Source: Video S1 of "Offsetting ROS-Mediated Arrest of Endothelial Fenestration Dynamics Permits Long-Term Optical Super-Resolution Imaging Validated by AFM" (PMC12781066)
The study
The authors image live mouse liver sinusoidal endothelial cells (LSECs) and their fenestrations, transcellular pores about 50-350 nm wide, and test how fluorescent dye, light and the antioxidant N-acetylcysteine (NAC) affect them.

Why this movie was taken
Label-free atomic force microscopy (AFM) separates effects of dye from effects of light. Primary wild-type C57BL/6 LSECs at 37 °C, with 1 mg/mL NAC throughout, go through four steps: imaging medium, medium with the membrane dye BioTracker 555, dye washout, then fluorescence-lamp illumination (two events). No fluorescence is shown. The scale beside the topography runs 0-4 µm in height; the stiffness-contrast panel (right, first frame) shows stiff substrate bright and soft cell dark. A smaller scan may be laid over a large one with different contrast. Small scans about every 2 min for 3 h, with large scans of about 8 min between them. Scale bars 20 µm (first frame) and 10 µm (last). The first frame is marked t=0.

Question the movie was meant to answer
Do fenestrations move or change across these steps, and if so, when and how?

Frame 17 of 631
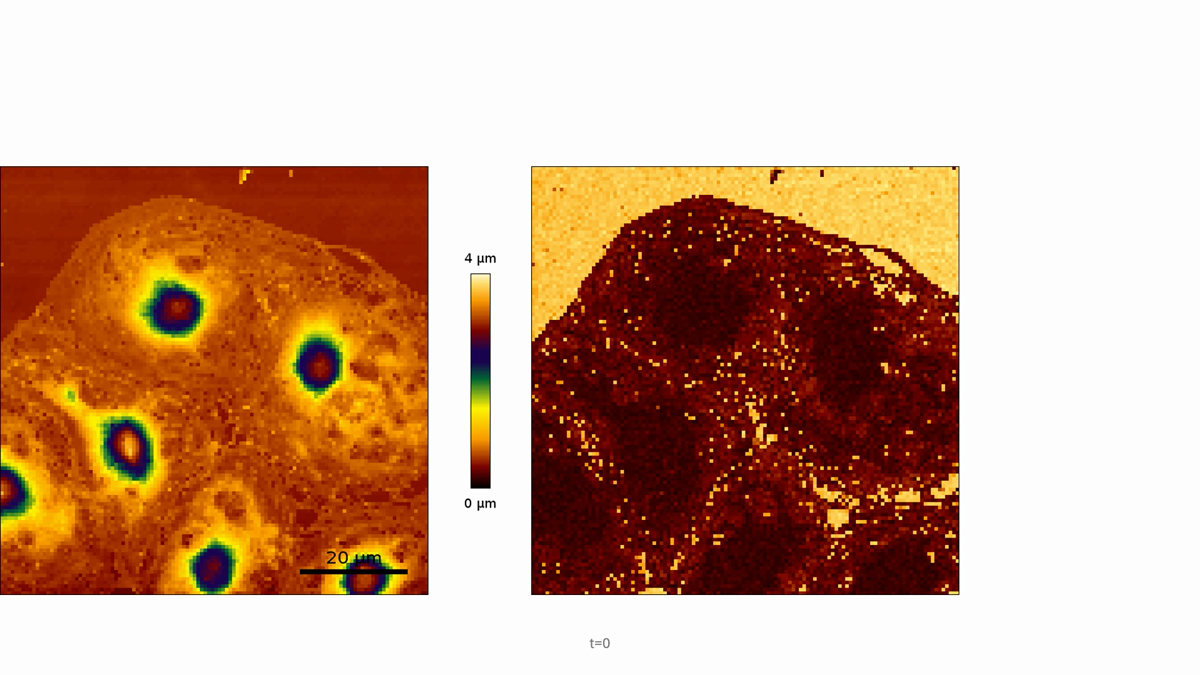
Liver sinusoidal endothelial cells line the liver's capillaries, and their fenestrations let plasma and small lipoproteins pass to hepatocytes while holding back blood cells. Each pore perforates very thin cytoplasm, often clustered with others in sieve plates. From other work, actin, spectrin and membrane organisation support these pores, which can open, close and move within minutes. The experiment asks whether membrane dye, its washout or lamp light disturbs them while NAC is present to limit oxidative damage. The AFM needs no fluorescence, so dye can be tested apart from illumination.

At the start the cells are well spread and form a nearly continuous sheet with a smooth free edge. Six nuclear regions are in view, some cut by the border, rising to roughly 3 µm, while the surrounding cytoplasm flattens to a fraction of that. The stiffness map reads soft across the cell bodies. Stiff specks scattered through the thin periphery probably mark pores or very thin cytoplasm where the tip senses the substrate, whereas larger stiff patches between cells and at the edge are more likely gaps. Each pixel spans about 0.6 µm, so individual fenestrations are not resolved; this frame gives a baseline of intact, flat cells and says nothing yet about movement.

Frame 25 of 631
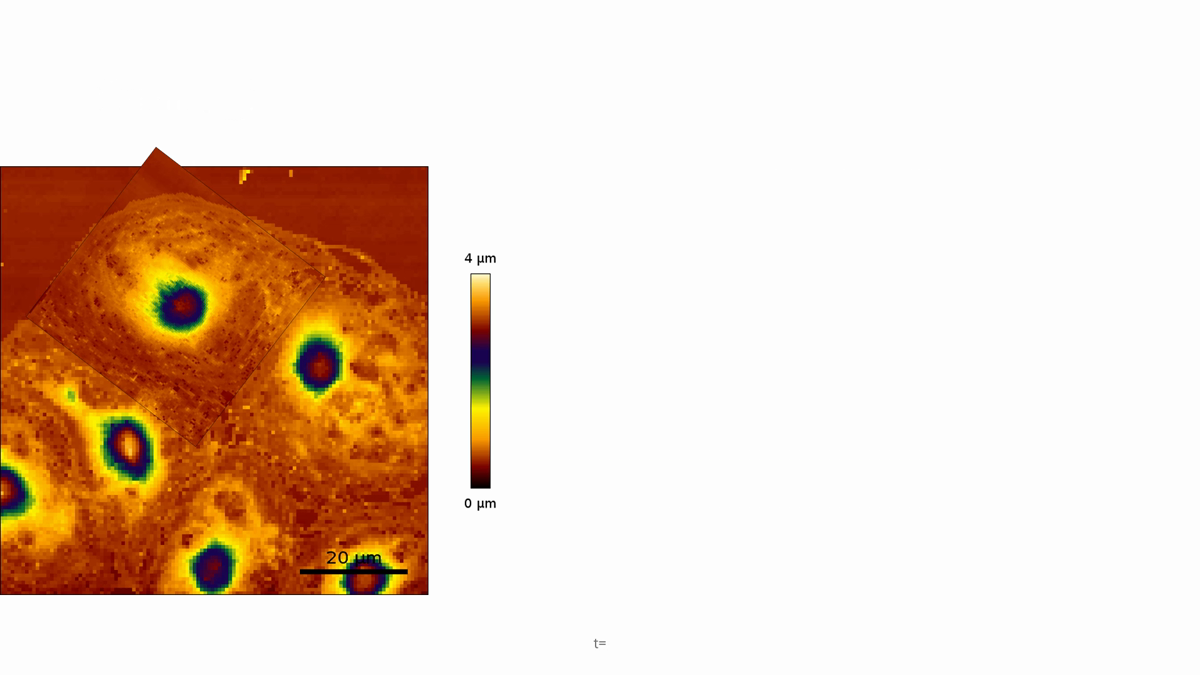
The cell at the sheet's free edge keeps its spread form, with its nuclear dome still rising to roughly 3 µm and thin cytoplasm reaching to the same smooth margin. I see no retraction or rounding. A finer scan, about 40 µm across, now covers most of this cell and some bare substrate, and it shows small depressions scattered through the flat cytoplasm around the nucleus. Some are probably fenestrations or groups of them in sieve plates, though at this magnification they could also be shallow dips that do not pass through the cell. Fine ridges curving around the cell, clearest on the side facing its neighbours, probably reflect cortical actin bundles or membrane folds pressing up from below.

The nuclear dome sits about 1 µm from its earlier position, too little to separate real movement from scan alignment. The neighbours are still the earlier large scan, so they offer no evidence of stability, and pore movement can only be judged from successive fine scans.

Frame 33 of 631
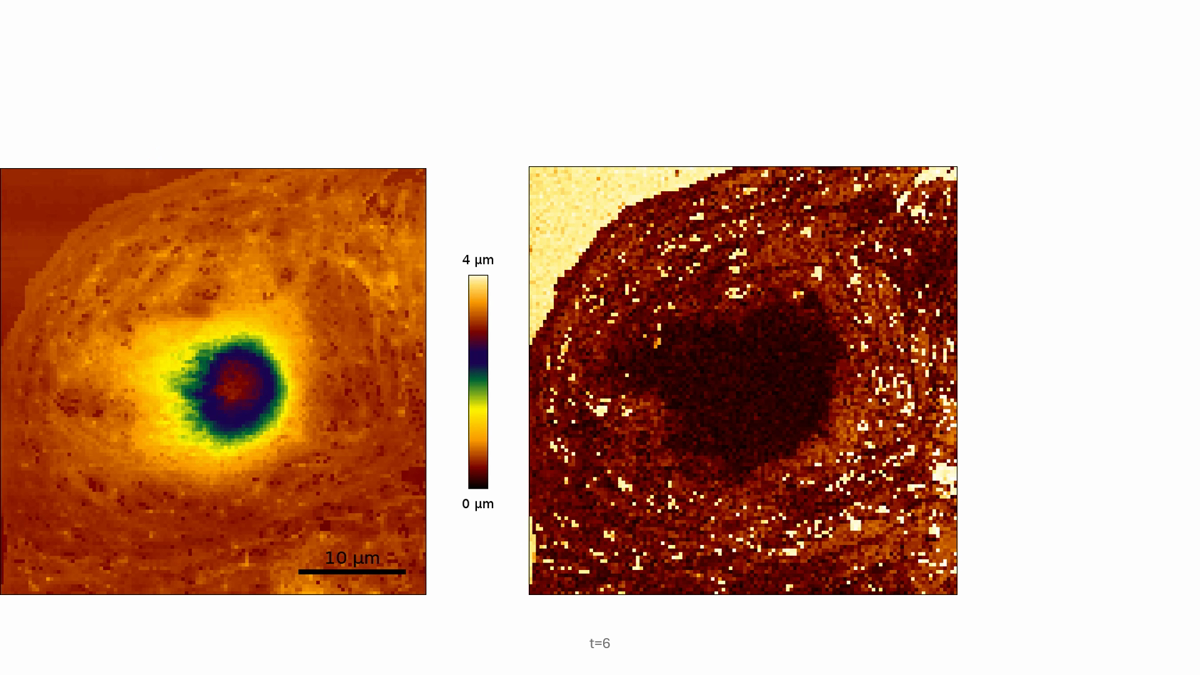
The free-edge cell is still well spread at t=6 (probably minutes), and its thin cytoplasm is now clearly perforated or nearly so. Stiff specks, about as stiff as the bare substrate, sit scattered through the soft periphery, which is also dotted with height dips. This favours true openings over shallow surface dips for many of them, though very thin cytoplasm would also let the tip sense the substrate. Many specks form arcs around the nucleus, between bands of intermediate stiffness that are probably actin bundles.

The region over and around the nucleus is uniformly soft and almost free of specks, and it extends beyond the dome itself. That fits thick, organelle-rich cytoplasm where a pore cannot easily span the cell. Each pixel is about 0.3 µm, so a speck may be one large fenestration or several small ones, while the largest stiff patches are more likely gaps. The cell shows no retraction, but this first fine stiffness map cannot yet show pore movement.

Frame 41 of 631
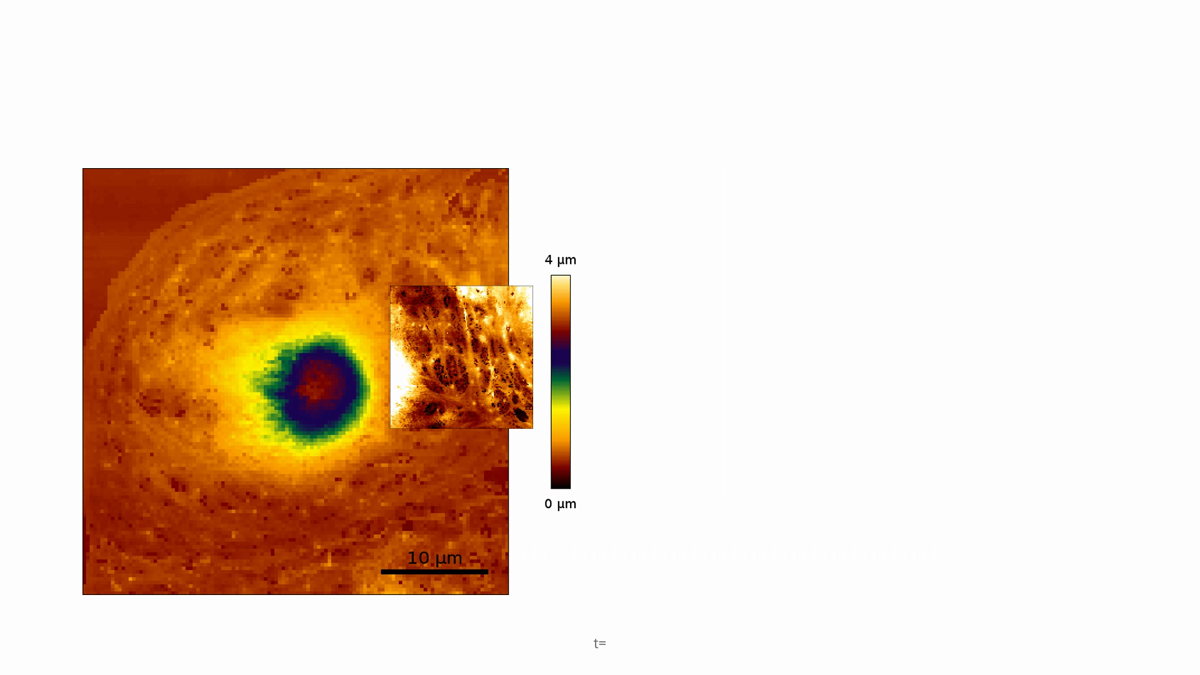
The free-edge cell's thin cytoplasm beside the nucleus now resolves into sieve plates, thin perforated patches set in a raised framework. A small scan about 13 µm across shows clusters of small depressions, very probably fenestrations, grouped into rounded or elongated fields. One field next to the perinuclear slope is about 3 µm wide, and others run in rows alongside it. This supports the idea that many of the coarse stiff specks were several pores blurred together.

Raised strands bound the fields and probably mark thicker cytoplasm supported by cytoskeleton, which could be actin bundles, microtubules or both. In fixed LSECs, microtubules appear to surround and separate sieve plates, while actin filaments surround each fenestration within a plate (PMC4637861). Pores thin out where the cytoplasm rises toward the nucleus, as expected if they need a very thin cell layer.

The small scan has its own height contrast, so its depths cannot be compared with the surrounding cell, which is still the earlier scan. This first detailed view is the baseline for pore movement and shows no change yet.

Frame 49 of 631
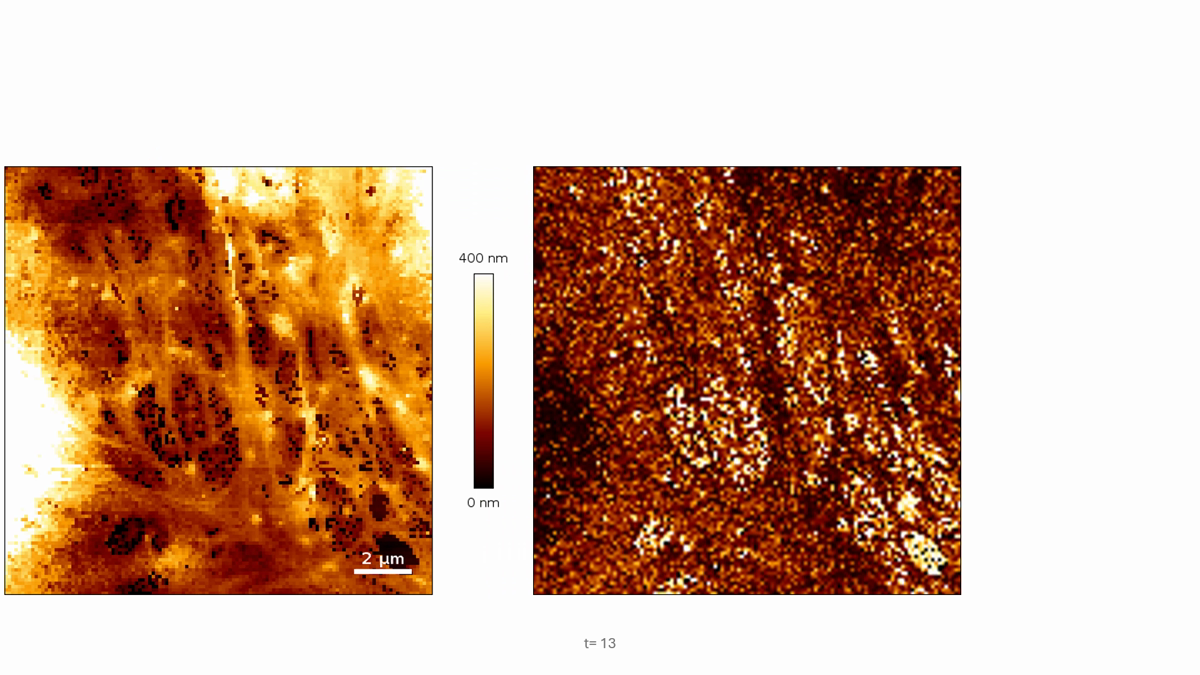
The cell's thin cytoplasm is now shown to be perforated at the scale of single fenestrations, because height and stiffness agree. In the 3 µm sieve plate beside the nucleus, pits fall to the bottom of the 400 nm height range, and the same field is peppered with points far stiffer than its surroundings. The tip is therefore probably reaching the substrate through many of these pores, though a very thin floor could look similar. Pits are often only one or two pixels wide (about 0.13 µm each), so pore diameters are at the resolution limit.

The strands between plates are higher and softer than the pores, as expected of thicker cytoplasm, perhaps with actin inside. The rising perinuclear cytoplasm is softest and nearly pore-free. A roughly 1 µm stiff opening at the corner farthest from the nucleus is too wide for a normal fenestration and is more likely a gap or fused pores.

The plates and strands keep the arrangement of the previous view, which may be the same scan enlarged, so at t=13 pore movement still cannot be judged.

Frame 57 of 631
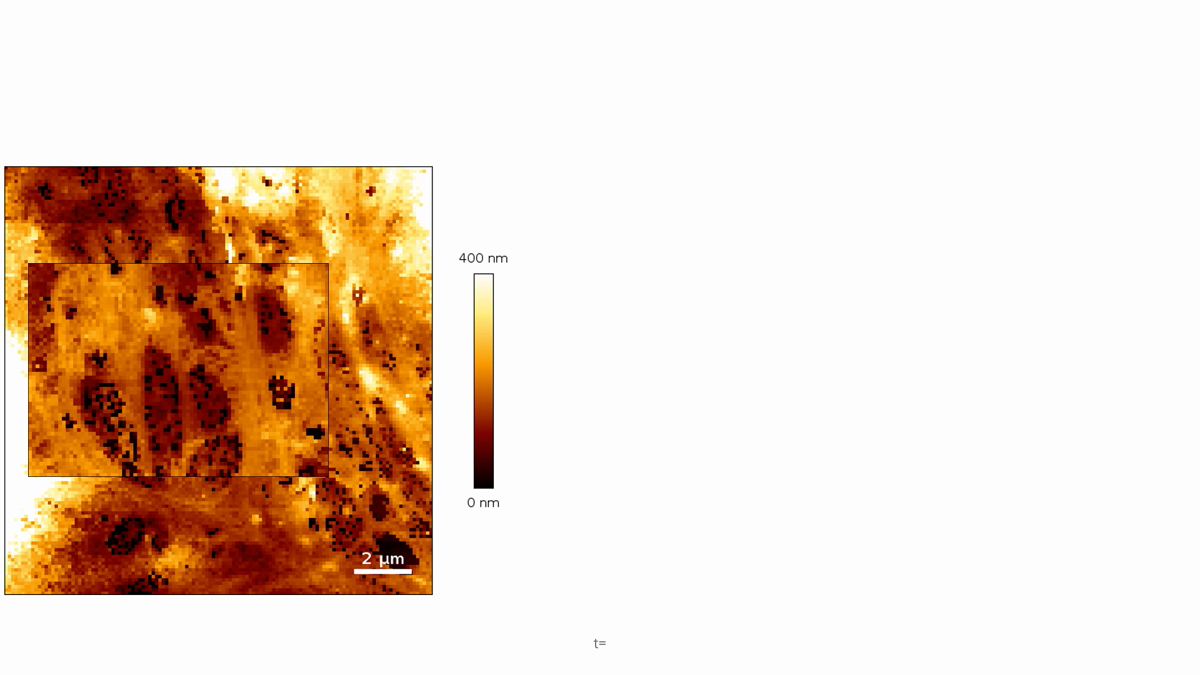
The sieve plates appear to keep their arrangement between two scans of the same cell area. A newer small scan, laid over the earlier one, shows separate perforated fields bounded by raised cytoplasm. It looks at first as if the 3 µm plate has broken up into larger, elongated fields. The pattern is nevertheless that of the earlier group: a plate on the nuclear side, a long one beside it, and two more stacked next to that, with the same raised strands between them. The two patterns fit best if the newer scan is drawn about one and a half times too large.

Read that way, the plates are about 2.5 µm long rather than nearly 4 µm, and the actin- or microtubule-supported strands that frame them have held their places. Pores within the plates may still have moved, but neither scan is fine enough here to say so. The surrounding cytoplasm is the earlier scan and says nothing about stability.

With no stiffness map or time value here, I cannot confirm that pits reach the substrate. The movie is still in its step captioned as control, so the cell has met neither dye nor lamp light.

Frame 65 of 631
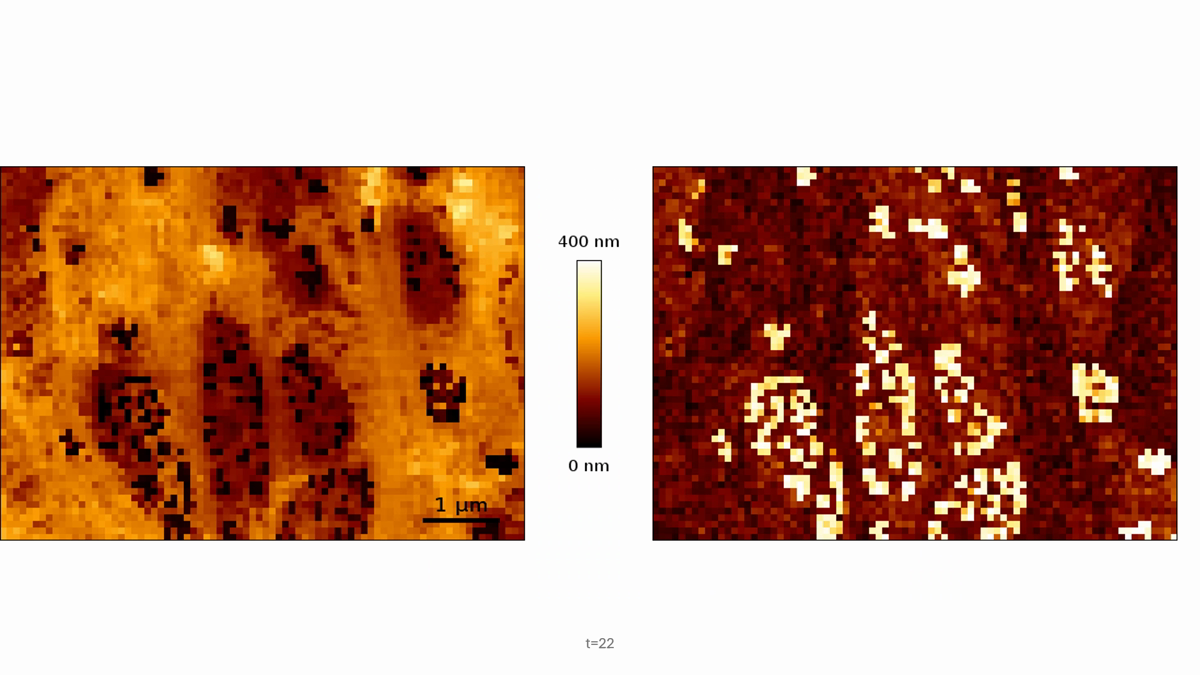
The sieve plates are now confirmed as truly perforated fields. At t=22 (probably minutes), most of the deep pits in each elongated plate coincide with points far stiffer than the surrounding cytoplasm, so the tip probably reaches the substrate through open fenestrations, though a very thin floor could look similar. The thin lattice between the pores stays soft, as do the thicker strands separating plates. A few stiff openings lie alone or in small clusters within thicker cytoplasm, so pores are not confined to the plates.

The plates match the newer inset seen previously, probably the same scan enlarged. The scale bar here gives the longest plate about 2.5 µm and the whole field about 7 µm across, and at that scale the group of plates matches the one at t=13. The plates and their strands have therefore persisted for about nine minutes in control medium, longer than many single fenestrations stay open: in other AFM work about three quarters of pores lasted less than 20 minutes (PMC7311612). The next small scans are needed to track pores within the plates.

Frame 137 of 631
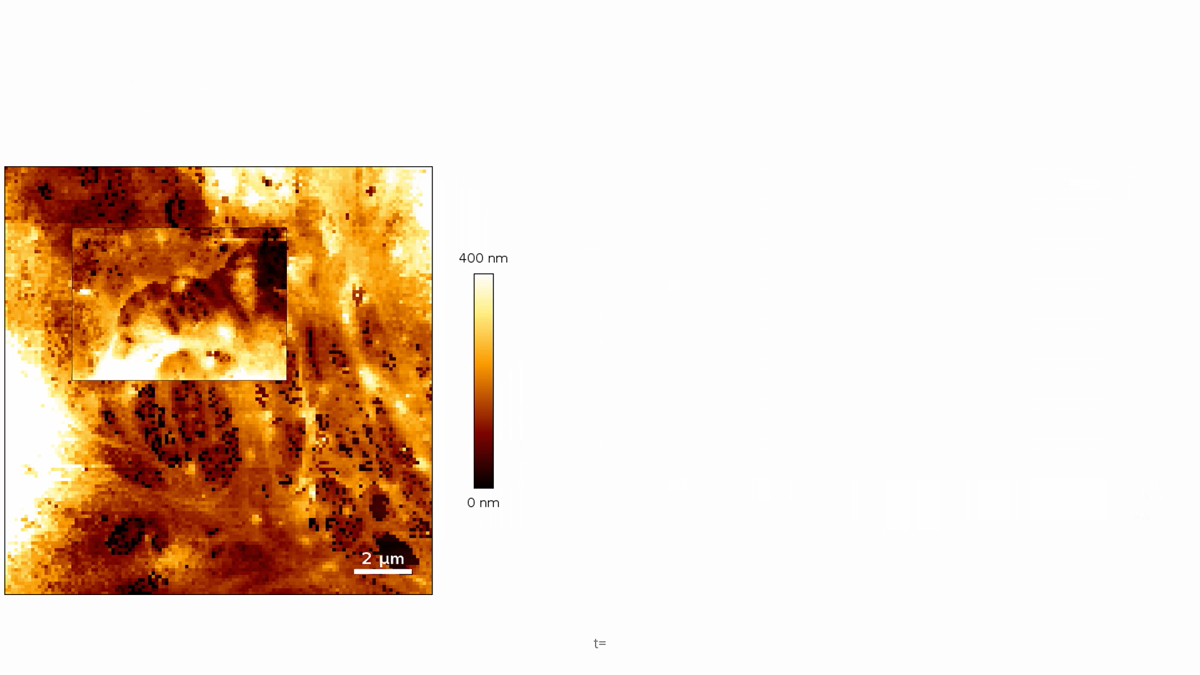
The sieve plates are remodelling over minutes, and successive fine scans now show it directly, still in control medium. From t=22 to t=25 they change little. By t=29-31 the plate farthest to one side of the row has narrowed, while a thin perforated field beyond the thick strand on the opposite side has broadened and stays broad. The two central plates persist but tilt, and fewer stiff points remain, mostly along their rims, so some pores have probably closed or narrowed below the tip's resolution.

At t=37 part of the shrinking plate becomes one deep, stiff opening about 0.5 µm wide, too large for a normal fenestration. By t=38 separate small pits and stiff points lie there again. Neighbouring pores have probably fused as the lattice between them gave way, and the lattice then re-formed within a minute or two, though a briefly unresolved lattice could look similar. Shifting actin-supported strands could underlie all this, but actin is not imaged.

The membrane dye goes on only after t=38, so this remodelling needs neither dye nor lamp light and is the cell's own baseline. The wide view has no time value, and its inset does not match the tracked plates, so it cannot show their fate.

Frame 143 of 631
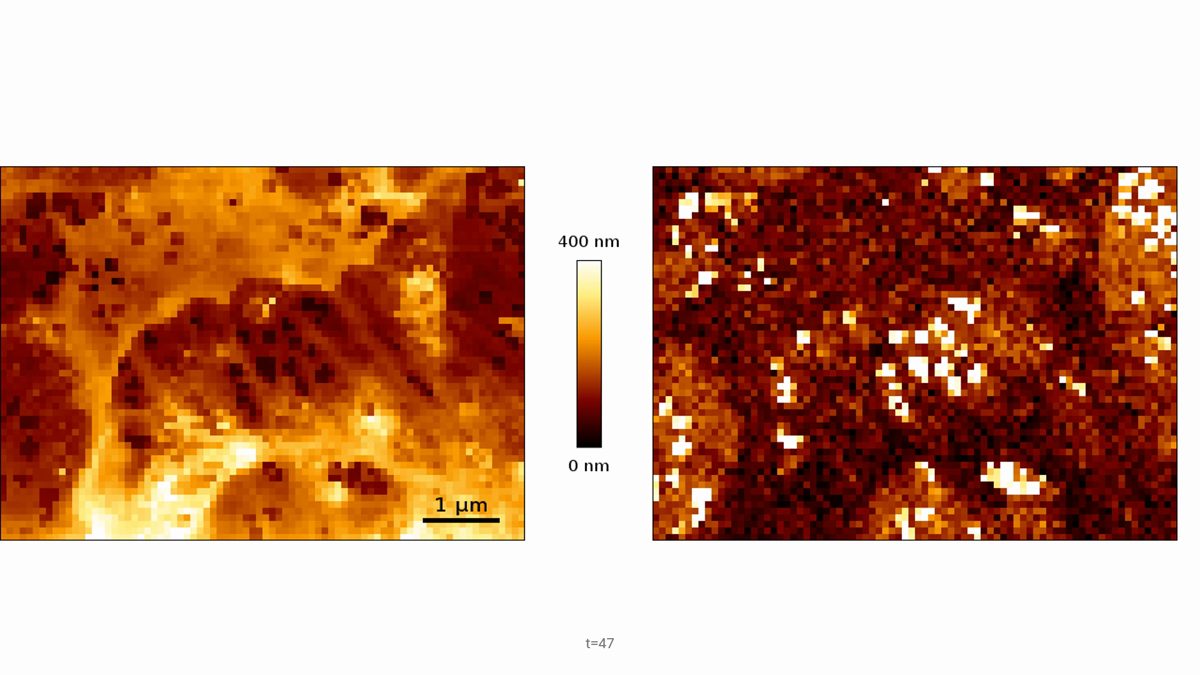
The cell keeps open fenestrations at t=47, in the first fine scan after the membrane dye was added, but only in parts of its thin cytoplasm. In one sieve plate, bounded by a curved raised strand, stiff points crowd into a central cluster about 1.3 µm across and mostly coincide with pits, so these pores are probably open to the substrate. Toward one end, parallel ridges and grooves cross the plate with almost no stiff points. Actin bundles or membrane folds could be ribbing intact cytoplasm there. Many shallow pits in the neighbouring thicker cytoplasm also lack a stiff signal; they may be closed dips, or pores too narrow for the tip.

A separate small field across the raised cytoplasm gives one stiff patch about 0.8 by 0.4 µm, either a gap from fused pores or several unresolved ones.

This pattern matches the inset in the wide view, so no new remodelling is shown. It does not match the plates at t=38, so the scan has probably moved to another part of the cell. Stiff points are sparser here than before dye, but a different patch cannot show whether the dye closed any pores.

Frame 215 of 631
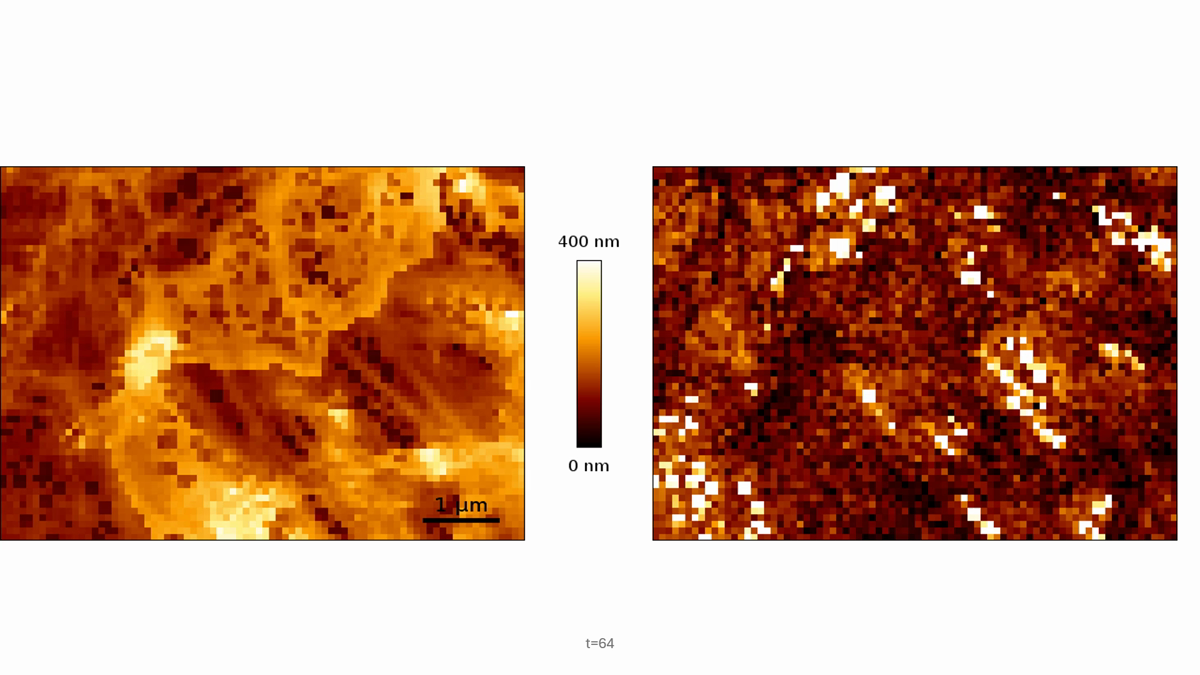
The sieve plate keeps remodelling with dye in the medium, and its open pores change from a rounded cluster into rows. Between t=47 and t=56 its pits and stiff points gradually line up along parallel ridges, and by t=64 they form narrow rows beside those ridges. Actin bundles probably confine the pores to the thin cytoplasm between them, though actin is not imaged. On the other side of a raised strand that appears by t=61, a nearly pore-free groove gains a short line of stiff pits by t=64, so pores have probably opened or widened there.

The thicker cytoplasm's sharp edge also moves across the view by about 1 µm, but the plate and its stiff points move nearly as far in the same direction, so most of this is scan drift rather than the edge growing over the plate. Its outline does change, from a smooth arc to a step. Shallow pits multiply within the thicker cytoplasm, most clearly by t=61, but most stay soft. They may be dips, narrow pores, or fenestrations in an overlapping cell layer.

The cell was already remodelling before dye, so these changes cannot be credited to it, but fenestrations clearly stay dynamic in its presence.

